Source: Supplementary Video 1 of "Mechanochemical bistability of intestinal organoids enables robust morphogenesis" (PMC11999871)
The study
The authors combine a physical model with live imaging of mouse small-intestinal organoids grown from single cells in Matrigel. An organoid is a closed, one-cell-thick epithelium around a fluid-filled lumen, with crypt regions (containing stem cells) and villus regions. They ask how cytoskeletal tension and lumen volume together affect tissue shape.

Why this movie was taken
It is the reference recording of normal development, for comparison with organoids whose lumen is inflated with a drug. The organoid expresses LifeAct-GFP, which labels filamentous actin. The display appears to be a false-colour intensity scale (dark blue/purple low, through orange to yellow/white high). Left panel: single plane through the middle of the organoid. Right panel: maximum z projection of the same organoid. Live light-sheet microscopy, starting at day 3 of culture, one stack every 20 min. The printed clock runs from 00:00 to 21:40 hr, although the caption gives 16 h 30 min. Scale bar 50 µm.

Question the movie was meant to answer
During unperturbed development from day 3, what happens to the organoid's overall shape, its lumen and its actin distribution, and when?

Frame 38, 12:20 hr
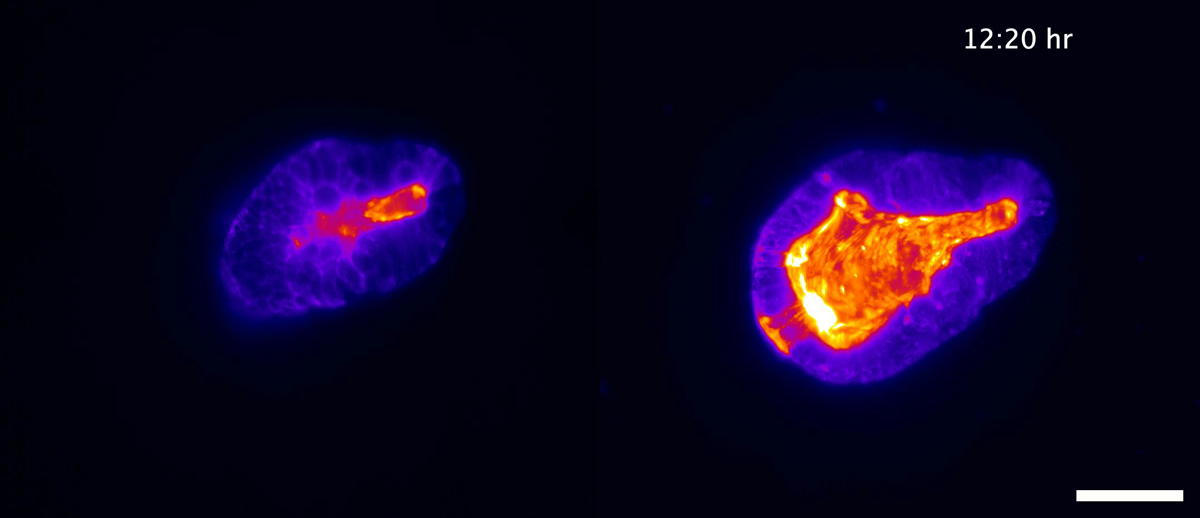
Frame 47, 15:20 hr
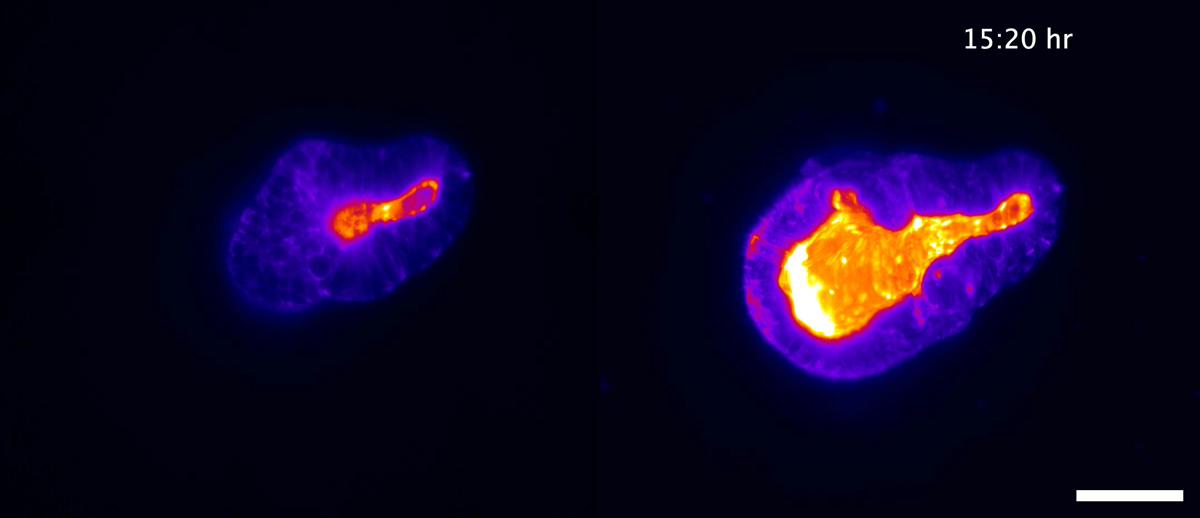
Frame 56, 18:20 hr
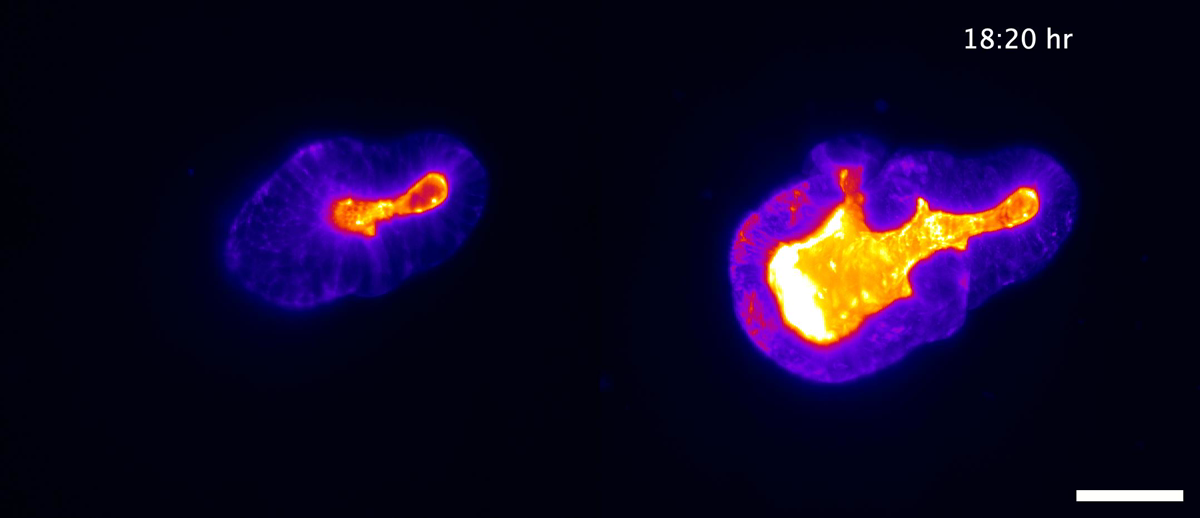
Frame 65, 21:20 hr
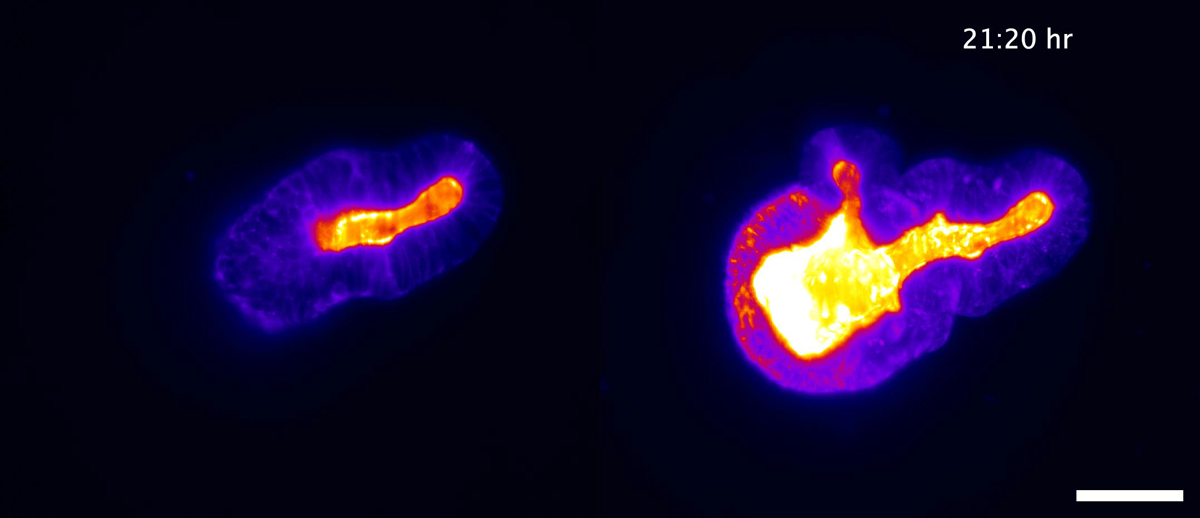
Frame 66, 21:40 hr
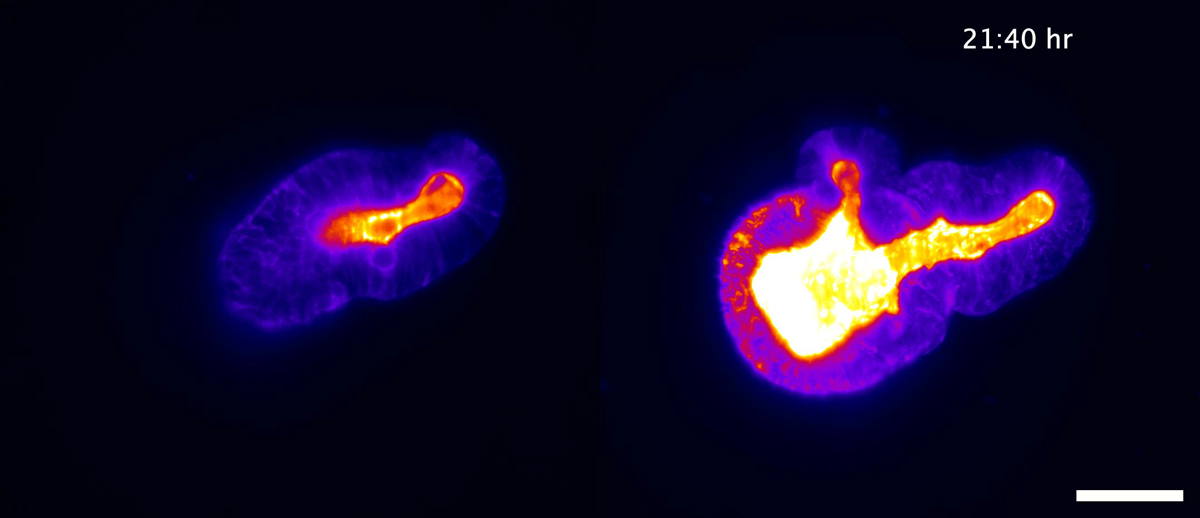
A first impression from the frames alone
The lumen brightening may follow loss of the reporter-rich cells into the lumen. Seen: before 13:20 the brightest signal is a compact patch. After the column vanishes it becomes a longer crescent at the same end. The chamber is textured and dimmer at 14:00, smooth and much brighter at 14:40, and the saturated region later spreads from the crescent side. Inference: the bright cells may have been shed as a mass against that end and leaked LifeAct-GFP, adding to concentration by fluid loss. If so, much of the apparent late actin rise traces to one cell-loss event. Brightening had already begun before 13:20, so this cannot be the only source.

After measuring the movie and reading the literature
Bright cell column collapses; lumen brightens without a step
In one gut organoid a very bright actin-labelled column in the wall collapses within 20 minutes and the wall closes behind it, but the glow of the cavity shows no step at that moment; extra signal accumulates only later and its source cannot be settled from this film.

At the end opposite the first bud, an unusually LifeAct-bright cell or small group spans the epithelium, with a compact apical patch and a bright basal foot. It persists from the first frame. Between frames 40 and 41 the foot vanishes and the apical signal jumps outward. The wall there thins from about 23 to 6 µm and is back to 18 µm at frame 44, dark again behind a bright crescent on the lumen side. This abrupt event, seen once in one organoid, is best read as collapse and probably apical loss of the bright cells. Their destination is inferred; the crescent saturates and no cell could be followed.

The lumen shows no step at that moment. Three measures of chamber area, with median or low-percentile intensity, all put estimated content at frames 41-43 within one standard deviation of the hours before. The striking change from a dim textured chamber at 14:00 to a smooth bright one at 14:40 starts from an unusual frame, when the chamber was briefly 15% larger and dimmer. Background and median wall are steady, so the display was not globally rescaled then.

Shrinkage concentrating the contents explains part of the rise, but less securely than a first test suggested. Both transient swellings dim the chamber, yet with an edge measure that does not depend on brightness the remaining frames show no correlation, and the darkest parts of the chamber brighten more than shrinkage predicts. After about frame 51 every index rises, by 45% to more than twofold at the end. Slow release from the lost cells, other shed cells, brightening wall, and projection haze remain possible. The first reader's idea is therefore weakened as a rapid leak and untested as a slow one.

Video 3 shows that luminal contents can glow and be diluted. In one budded organoid, over 18 min of swelling, the lumen centre falls from 251 to 15 while lumen radius grows from 63 to about 168 px, a 17-fold fall against a roughly 19-fold volume rise; the product wanders about twofold in between, and the first value is near saturation. That organoid shows no column collapse, but its history is unseen. Bright lumens also appear in the source figures, with Myh9-GFP too. Mouse intestinal organoid lumens collect green-fluorescent debris, so some signal may not be reporter.

What stands is modest: late brightness in this projection should not be read simply as more cortical actin, and its attribution to one cell-loss event is not shown. An unsaturated raw stack measured plane by plane would decide.

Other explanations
A. Reporter leaks from the collapsed cells (first reader). For: the bright mass ends beside the lumen; the index is flat before and rises afterwards; saturation grows from that end; the low-percentile index is up 20-30% by 44-50. Against: no step in 6 of 6 index versions; low-percentile intensity was already climbing faster before (4.5 per frame at 34-40; 3.2 at 44-60). Main cause of all brightening 10%; slow contributor to the late rise 40%.
B. The bright cells stayed in the wall and shortened. For: the bright zone moved outward at frame 41. Against: dark wall behind it by frame 44. 25%.
C. One-sided gradient is a solid shed mass, or a deeper lumen there. A freely diffusing protein should even out in minutes (inference). Saturated projection; not separable.
D. Autofluorescent dead-cell debris, not LifeAct-GFP. 20% as a substantial part; untested.
E. Display rescaling or bleaching, frames 36-52: 3%. After about frame 56 the left wall itself brightens with spots, so wall signal and haze may inflate the late index.
F. Focus or stage jump at frame 43, when the left plane also looks different. 20%; the no-step result at 41-42 stands without it.

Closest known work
Nearest opened: PMC9079111 (passages): extruded dead cells and debris collect in mouse intestinal organoid lumens and fluoresce green, newly plated organoids may lack this. Same: cell loss accumulating as luminal green signal. Differs: no time course of a single loss, no LifeAct.
PMC9388485 (passages): same culture type and light-sheet method; tracked cells extruded into the lumen (about 46% of progeny of failed divisions, about 5% of others). Differs: nuclear tracking, no luminal signal.
PMC11999871 (source, passages): bright lumen and shrinkage shown; column not mentioned in passages read.
PMC10066035, PMC12247696 (abstracts only, not opened): apical extrusion under force sensing or tissue tension, other settings.
Left as new: one timed example of a bright wall-spanning column collapsing, with no immediate change in lumen signal.

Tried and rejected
Shrinkage as a full explanation was weakened: the edge-based correlation vanishes without the two dips. The same core measure does detect the frame 43 dip and the rise at frames 33-34, so it is not blind; no synthetic step was injected, so the limit is about 2 SD, 5-11% for the median index and about 20% for the low percentile. The spatial gradient was not used to prove diffusion because its bright side saturates. The left plane cannot test the main chamber: by about frame 34 it cuts mainly the bud lumen. Automatic lumen masks failed on many inflated frames of Videos 2 and 3, so only Video 3 frames 1-9 are used. By eye the Video 2 lumen is dark and Video 4, six frames, has debris in a dark lumen. Seven literature searches gave no report of the same event.

